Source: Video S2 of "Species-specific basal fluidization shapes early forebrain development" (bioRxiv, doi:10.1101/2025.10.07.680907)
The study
The authors grow cerebral organoids from human, gorilla, chimpanzee and mouse pluripotent stem cells, inject fluorescent oil microdroplets between the cells of the neuroepithelium, and use live imaging to study tissue dynamics and mechanics.

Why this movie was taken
It compares droplets across species, ages and cell lines. Red is the oil droplet (7-15 µm radius, PEG-coated so cells do not stick), located in the basal region of the tissue. White/grey is EGFP-CAAX, marking cell membranes. Coloured lines are droplet tracks, blue at the start and red at the end, drawn in full from the first frame. Eight labelled panels. Top, left to right: human IMR90 day 10, day 15, day 20; human CRTD (a second human line) day 10. Bottom: gorilla day 10, gorilla day 15, mouse day 6.5, chimpanzee day 10. No drug treatment. The printed clock runs from 0 to 65 min, about 5 min per frame. Scale bars 20 µm; magnification differs between panels.

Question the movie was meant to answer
How do the droplets behave over time in each panel, and does this differ with species, age or cell line?

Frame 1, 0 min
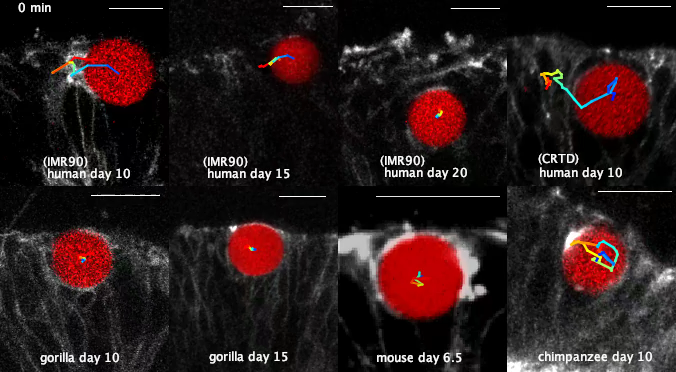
Each panel shows the basal side of a neuroepithelium, the sheet of progenitors that builds the early forebrain. EGFP-CAAX outlines thin, elongated cells, seen most clearly in both gorilla panels as processes running from the basal edge toward the apical side, which lies out of view. In neuroepithelia generally, these cells span the tissue, and their nuclei shuttle between the two sides with the cell cycle [PMC4309187].

The oil droplet is a passive, non-adhesive object wedged between cells. It should move only if neighbouring cells push it, flow past it or open a gap, so its path reports local forces and how easily the cells yield.

At time zero most droplets lie just under the basal edge. The human day 20 droplet is deeper, beneath a layer of membranes running parallel to the surface, perhaps early neuronal processes, so its depth as well as its age may matter. All are nearly round. A droplet's shape reports only how uneven the stress around it is, scaled by its interfacial tension [PMC12325631], so roundness does not show that the cells push weakly. Membranes wrap closely around several, brightest in mouse and chimpanzee.

The full tracks already show what is coming: excursions of roughly one droplet diameter, mostly parallel to the basal surface, in both day 10 human lines, a shorter one at human day 15, a looping path in chimpanzee, and near-confinement in human day 20, gorilla and mouse. Basal human tissue is therefore probably more dynamic or more fluid when young, though each condition is one droplet here.

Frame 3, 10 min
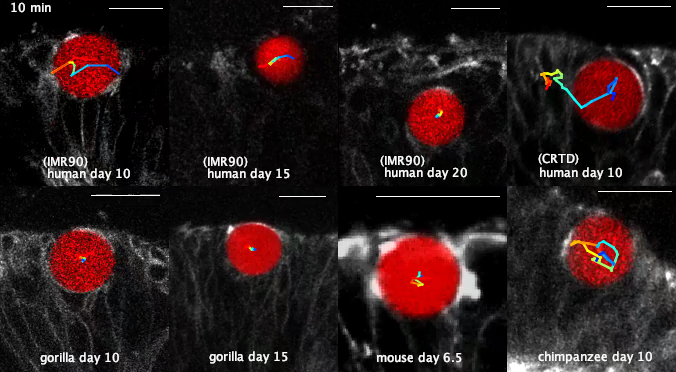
In the day 10 IMR90 tissue, the basal cells let the droplet slide sideways about 12 µm in 10 minutes, faster in the second half. It passes into the cluster of bright membranes that stood beside it, and EGFP-CAAX now lines its trailing side too. The cells therefore seem to part ahead and close behind without lasting damage. The droplet stays nearly round, about a tenth longer than wide, as at the start, so the move brings no clear extra squeezing. What pushes is not visible, because the label shows only membranes: basal processes, shifting cell bodies or tissue flow could each do it.

The day 15 droplet moves the same way, about half as far. CRTD day 10 has barely started its excursion, so this movement looks episodic, not steady. In chimpanzee the droplet shifts only a few micrometres as its bright membrane cap fades.

Human day 20, gorilla and mouse cells hold theirs within about 1 µm.

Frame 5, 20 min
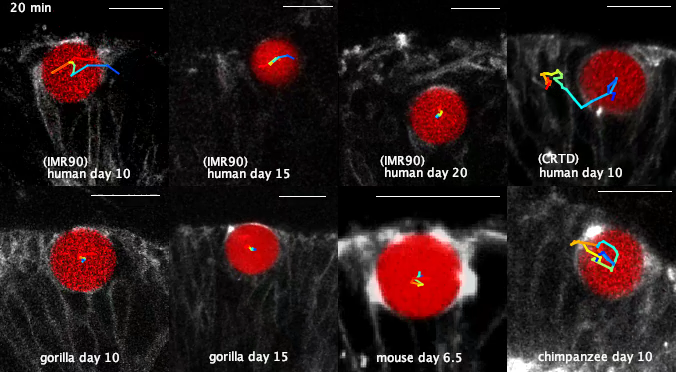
The day 10 IMR90 cells move their droplet in bursts. It goes another 6-7 µm sideways and slightly inward by 15 min, then stalls and edges back toward the basal surface. An elongated cell now bends around its leading flank, with membrane also over its basal side, so those neighbours may be resisting, though a lapse in pushing would look similar. The day 15 droplet creeps only about 2-3 µm, nearly all before 15 min.

In CRTD the cells shift theirs about 4 µm, but basally, before any large lateral step. Its outline also shrinks, so it is probably moving in depth as well.

In chimpanzee the droplet moves about 4-5 µm, mostly along the surface and slightly inward. Half of this happens by 15 min, when only a faint membrane crescent lies behind it; the compact, intensely EGFP-CAAX-positive structure is first seen at 20 min. It could be a protrusion or bleb that joined in, or membrane gathering in vacated space, but it is not needed to start the movement.

Around the mouse droplet, membranes redistribute along both flanks without net displacement, so membrane activity alone does not guarantee transport. Gorilla and human day 20 remain nearly confined.

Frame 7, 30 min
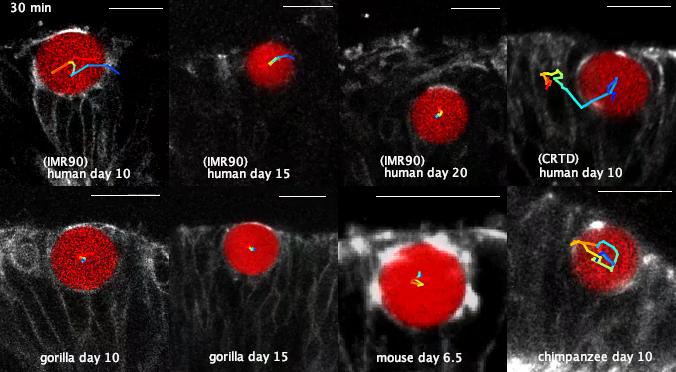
The day 10 IMR90 cells now shift their droplet outward: after the lateral stall it moves about 3 µm toward the basal surface and raises the EGFP-CAAX layer above it into a thin, bright arch. Cell processes converge beneath it. Probably the cells below push while the basal layer stretches and resists, although the droplet's larger outline suggests some movement through the focal plane.

Human day 15 cells end their pause and step theirs about 3 µm sideways and inward between 25 and 30 min. CRTD cells hold theirs against the basal surface, where membranes curve around both flanks and the droplet becomes about 15% longer than wide. That is the clearest sign so far of uneven squeezing, although bright membrane overlapping its edge makes the value approximate.

In chimpanzee, the droplet holds until 25 min, then returns about 2 µm toward the bright structure as that structure shrinks. This fits a retracting protrusion or bleb better than stable filling membrane, but does not prove pushing.

Mouse cells displace theirs 1-2 µm inward, while membrane thickens over its basal shoulders. Its basal outline looks indented there, from local compression or overlapping signal. In gorilla day 10, rounded membrane outlines, probably cell bodies, become distinct on both sides without moving the droplet. Gorilla day 15 and human day 20 stay nearly confined.

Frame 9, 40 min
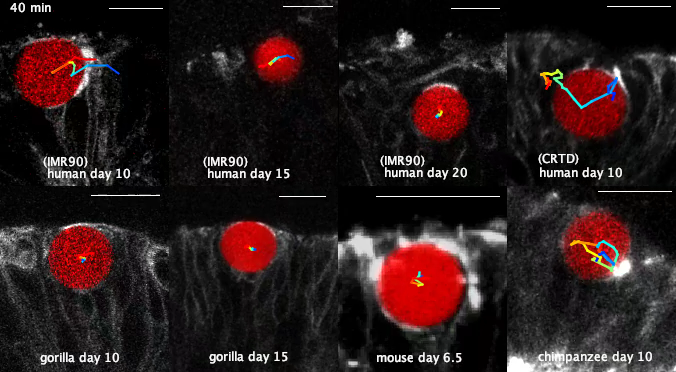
The day 10 human cells drive another burst, now in both lines. IMR90 cells hold their droplet until 35 min, then let it go about 8 µm sideways and slightly inward; the stretched arch is gone, and EGFP-CAAX forms a thick crescent on the trailing flank, where processes converge. CRTD cells first let theirs back about 3 µm, mainly inward, then move it about 7 µm in 5 minutes, with a bright membrane wedge behind and bent processes alongside; its elongation eases. Neighbours probably push from behind, though closing into vacated space would look similar.

In chimpanzee, the basal bright structure vanishes, another appears on the opposite flank, and the droplet moves 4-5 µm almost directly away from it, mostly by 35 min. Structure and movement appear in the same 5 minutes, so the frames cannot say which came first.

Human day 15 cells return theirs about 4 µm, mostly after 35 min, so the preceding step was reversible. At day 20 a membrane bulb grows at the surface without evident effect on the deeper droplet, which creeps about 1 µm basally as the membrane over its basal pole brightens. This could mean that membrane is being pressed or gathered there. Mouse membrane thins over the shoulders and the indentation disappears, with little displacement; gorilla droplets stay confined.

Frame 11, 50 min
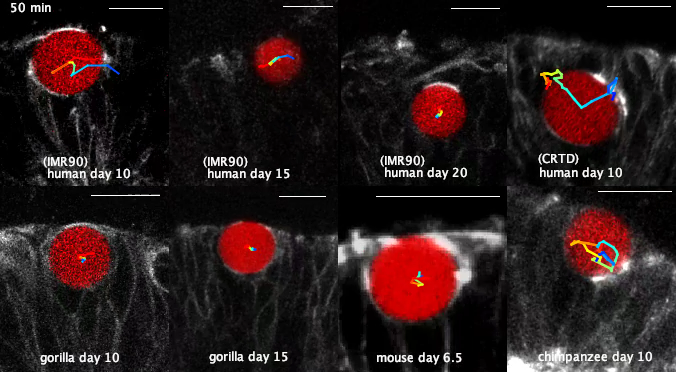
The day 10 IMR90 cells reverse their last burst. They hold the droplet until 45 min, then within 5 minutes it goes about 6 µm back along its path and 4 µm toward the basal surface. The thick trailing crescent gives way and the thin EGFP-CAAX arch returns over the droplet, so basal membranes deform repeatedly without evident rupture. Cells on the former leading flank, now marked by a bright patch, may push back; elastic recoil of displaced neighbours could also contribute.

CRTD cells instead keep theirs creeping onward, about 3 µm, as trailing membrane spreads into a curved band. This is slower than the preceding burst.

In chimpanzee the bright structure flattens to a thin crescent by 50 min, yet the droplet does not return. Retraction therefore need not pull it back, which weakens that earlier pairing.

Mouse cells shift theirs 1-2 µm sideways and slightly basally, with flank membrane following. Human day 15, day 20 and gorilla droplets stay essentially confined, although the day 20 surface bulb shrinks.

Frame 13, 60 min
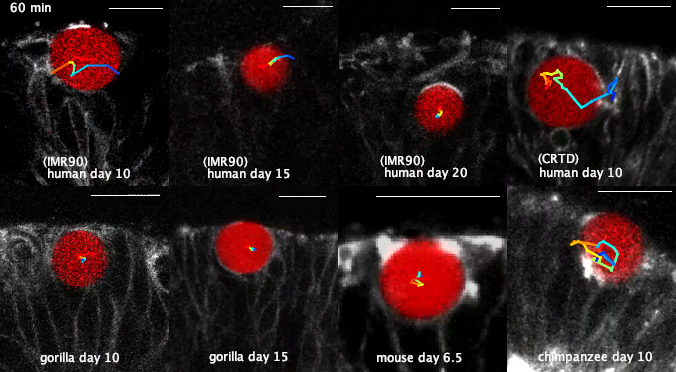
The human day 15 cells now make their largest single move: they shift their droplet about 6 µm sideways and inward in 5 minutes, then almost stop. Calm, step and return have alternated in this tissue, so bursts are not specific to day 10, and confinement over short windows should be read cautiously.

IMR90 day 10 cells return theirs another 6-7 µm along its path, mostly after 55 min, as processes gather on the trailing flank. CRTD cells carry theirs about 7 µm onward and basally while the trailing band breaks up and fades, so that band is not needed for continued motion. A membrane ring, perhaps a bleb or process in cross-section, appears beneath.

In chimpanzee, the bright structure swells beneath the droplet by 55 min with little displacement. The droplet then moves about 3 µm along the surface and slightly inward, not directly away from that site, and the structure ends up on the trailing flank. The direction does not fit a simple push from below; membrane gathering in the droplet's wake, or a push that began after the structure had moved, would fit better.

Mouse cells shift theirs 2-3 µm away from a bulging shoulder, then about halfway back as membrane spreads. Day 20 surface membranes rearrange, but that droplet and both gorilla droplets stay confined.

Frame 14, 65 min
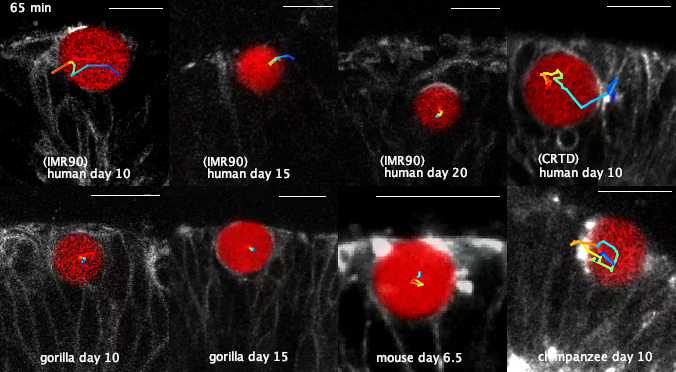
The day 10 IMR90 cells keep returning their droplet, but the burst is fading: it goes another 3-4 µm along its path, and the bright EGFP-CAAX cap stays behind over its trailing shoulder. Because the cap does not travel with the droplet, a shift of the whole tissue cannot explain the step. Converging processes still stand on that side, though in this plane a gap now separates most of them from the droplet. Continued contact may therefore be unnecessary, which leaves room for recoil or local flow, but contact above or below this section cannot be excluded. The droplet has regained about two thirds of its lateral excursion.

CRTD and day 15 cells each move theirs only about 1-2 µm, so their bursts have largely ended. In chimpanzee, the bright structure spreads along the trailing flank as the droplet edges 1-2 µm, only partly away from it, so a push is possible but weakly supported.

Mouse cells shift theirs about 1 µm sideways, while flank membrane follows and resolves into two patches. Human day 20 and gorilla droplets show no burst. The human day 20 and gorilla day 10 outlines have shrunk, so slow movement in depth may be hidden.

Over 65 minutes, both human day 10 lines, human day 15 and chimpanzee show episodic transport, reversed in part in all but CRTD's lateral run. Day 15 ends about 14 µm from its start, close to CRTD's 16 µm; the others moved 5 µm or less. Lower basal activity or stiffer surroundings could explain confinement, but one droplet per condition cannot establish age or species differences.

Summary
Elongated neuroepithelial cells surround each non-adhesive droplet on the basal side, so its path reports how they push, part and yield. IMR90 day 10 cells moved theirs in bursts: about 12 µm sideways by 10 min, a stall near 20 min, another step by 40 min, then a return over about two thirds of the lateral excursion by 65 min. The basal membrane arched over the droplet at 30 and 50 min without evident rupture. CRTD cells held theirs at the basal surface, where it became slightly elongated, then moved it sideways from 30-40 min onward, mostly one way. Day 15 cells alternated pauses with forward steps and one return, with the largest step at 50-55 min. Chimpanzee cells redirected theirs repeatedly, beside changing bright membrane structures. Mouse cells remodelled membrane actively but moved theirs only 1-3 µm. Human day 20 (basally) and gorilla day 15 (sideways) crept 4-5 µm without bursts; gorilla day 10 stayed nearly in place. Most droplets stayed nearly round, which limits how uneven the stresses were, not how large the pushes were.

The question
Partly answered. Both human day 10 lines show large, burst-like movement, with different timing and reversibility (0, 20, 40, 65 min). Day 15 is also episodic; its net shift, about 14 µm, is close to CRTD's 16 µm and larger than IMR90 day 10's 10 µm, because IMR90 reversed. Day 20 moves far less. Chimpanzee makes smaller, turning excursions; gorilla and mouse move little. This fits greater basal dynamics in young human tissue, and other work found that human neuroepithelial cells change shape later than gorilla cells [PMC8054913]. However, one droplet per condition cannot separate age, species or line from depth and droplet size, and movement in depth is not measured. The CRTD and chimpanzee tracks extend beyond their 65 min positions, so whole-track lengths should not be compared.

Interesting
1. What moves the droplets is not labelled here. In the study's companion movie, human tissue given hydroxyurea-aphidicolin or extra N-cadherin, treatments used to suppress nuclear fluctuations, moved its droplet only about 3-5 µm in 70 min. Radially shifting nuclei and cell bodies are therefore a good candidate, but both treatments could change other properties too. Human neuroepithelial cells also retract their basal processes at mitosis [PMC5290330], which might open gaps. Moderate confidence. Test by imaging nuclei, membranes and droplet together in 3D.

2. Chimpanzee membrane structures switch flanks, and several end on the droplet's trailing side. They could be protrusions or blebs that push, or membrane gathering in the wake. Only the 30-35 min move points directly away from a large bright structure; at 15 min movement began before one appeared, and at 55-60 min the direction did not fit. Low confidence in pushing. Sample drift of a few micrometres may also contribute. Test with faster 3D imaging of actin and myosin, and local ablation.

3. IMR90 day 10 cells send the droplet back along much of its path (40-65 min). Elastic recoil, opposing pushes or local flow could explain this. The reversal is clear, its cause uncertain. Test by tracking neighbouring membranes, ablating one flank, or acutely inhibiting myosin.

4. Human day 20 and gorilla day 15 droplets creep relative to surrounding tissue that shifts only about 1 µm, so sample drift does not explain it. At day 20 the membrane over the droplet's basal pole brightens for most of the hour, perhaps because membrane is pressed or gathered there. Moderate confidence in the creep, low in its cause: the shrinking day 20 outline means the focal plane is also changing. Test with 3D tracking relative to the basal surface.

